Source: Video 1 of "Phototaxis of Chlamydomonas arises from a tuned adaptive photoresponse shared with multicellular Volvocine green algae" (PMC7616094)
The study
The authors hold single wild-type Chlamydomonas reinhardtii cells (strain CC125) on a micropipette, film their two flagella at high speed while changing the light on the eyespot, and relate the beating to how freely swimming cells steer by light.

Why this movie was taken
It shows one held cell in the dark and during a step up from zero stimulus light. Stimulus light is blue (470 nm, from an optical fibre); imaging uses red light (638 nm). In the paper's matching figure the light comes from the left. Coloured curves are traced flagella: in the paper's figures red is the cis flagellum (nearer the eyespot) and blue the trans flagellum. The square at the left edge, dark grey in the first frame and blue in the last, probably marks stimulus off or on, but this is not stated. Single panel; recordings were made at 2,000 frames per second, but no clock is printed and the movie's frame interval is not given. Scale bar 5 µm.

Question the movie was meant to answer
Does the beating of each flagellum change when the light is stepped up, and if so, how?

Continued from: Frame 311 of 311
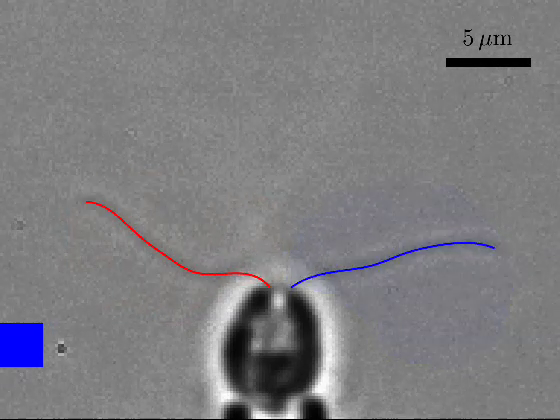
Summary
The cell drives a breaststroke with two dynein-powered flagella. Each beat takes about 40 frames (50 Hz if every recorded frame is shown; all times assume this). In the presumed dark (frames 1–109) the two flagella stay phase-locked but unequal: cis leads slightly and reaches about 3 µm farther anteriorly, while trans sweeps at least 3 µm farther posteriorly.

The presumed light marker switches on at frame 110. For about 25 ms, to frame 160, neither stroke clearly changes. By frame 177 (about 30 ms) the trans bend rises and unrolls faster. Near frame 222 (about 55 ms) trans crests at 6.4 µm anterior to its base against 4.5 µm for cis, reversing the dark offset. By frame 265 (about 78 ms) each has regained roughly 60% of its change in forward reach, and cis leads again. To frame 311 (about 100 ms) cis remains about 1 µm short and trans about 1 µm beyond its dark reach. The trans tip's rear limit draws in from more than 6.8 µm to about 3.5 µm posterior to its base and does not return.

In other work, channelrhodopsin currents carry calcium (PMC9700795), to which the two flagella respond oppositely (PMC3973360). That probably explains the response, but calcium was not measured here.

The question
Yes: both flagella change, in opposite directions. Cis loses forward reach, sweeps a smaller area and passes its bend outward more slowly (about 17–19 frames against 11–12 from a 3 µm arch to three-quarters along). Trans gains forward reach and loses rearward reach, so its stroke shifts forward rather than enlarging. The baseline is frames 1–109, strokes are little changed to frame 160, onset is near frame 177, the effect on reach is strongest at frames 212–225, and it has partly reversed by frames 253–311. Beat period stays near 40 frames, so stroke shape and relative timing change more than rhythm.

The movie answers partly: the change is clear in this cell, but it shows one step, about three dark and five lit beats, and no unstimulated control. The stimulus marker and frame interval are inferred, and natural fluctuation cannot be excluded.

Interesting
1. The strokes are unequal before light: cis is held more anteriorly. The axonemes may differ in resting mean bend, or the cell may be rotated on the pipette. I am confident of the asymmetry, not of its cause. Film many cells, re-held at several rotations, and compare *ptx1* mutants, reported to lack normal cis–trans differences.

2. Forward reach partly returns by about 78 ms, but slow cis bend propagation and the forward-shifted trans stroke last to the end. Reach and timing may be regulated separately, the axonemes may adapt at different rates to one signal, or beats may simply fluctuate. Confidence is moderate for the pattern, low for its cause. Record for seconds over repeated steps, with unstimulated controls and, if feasible, calcium imaging in each flagellum.

3. Trans briefly takes the lead in unrolling (frames 177–225), yet cis still arches first at its base, as in the dark, and the pair stays locked. Light may affect bend propagation more than initiation, with basal coupling holding the rhythm. Confidence is moderate for the pattern, low for the mechanism. Measure curvature waves along both flagella, and repeat in *vfl* mutants with defective basal fibres.

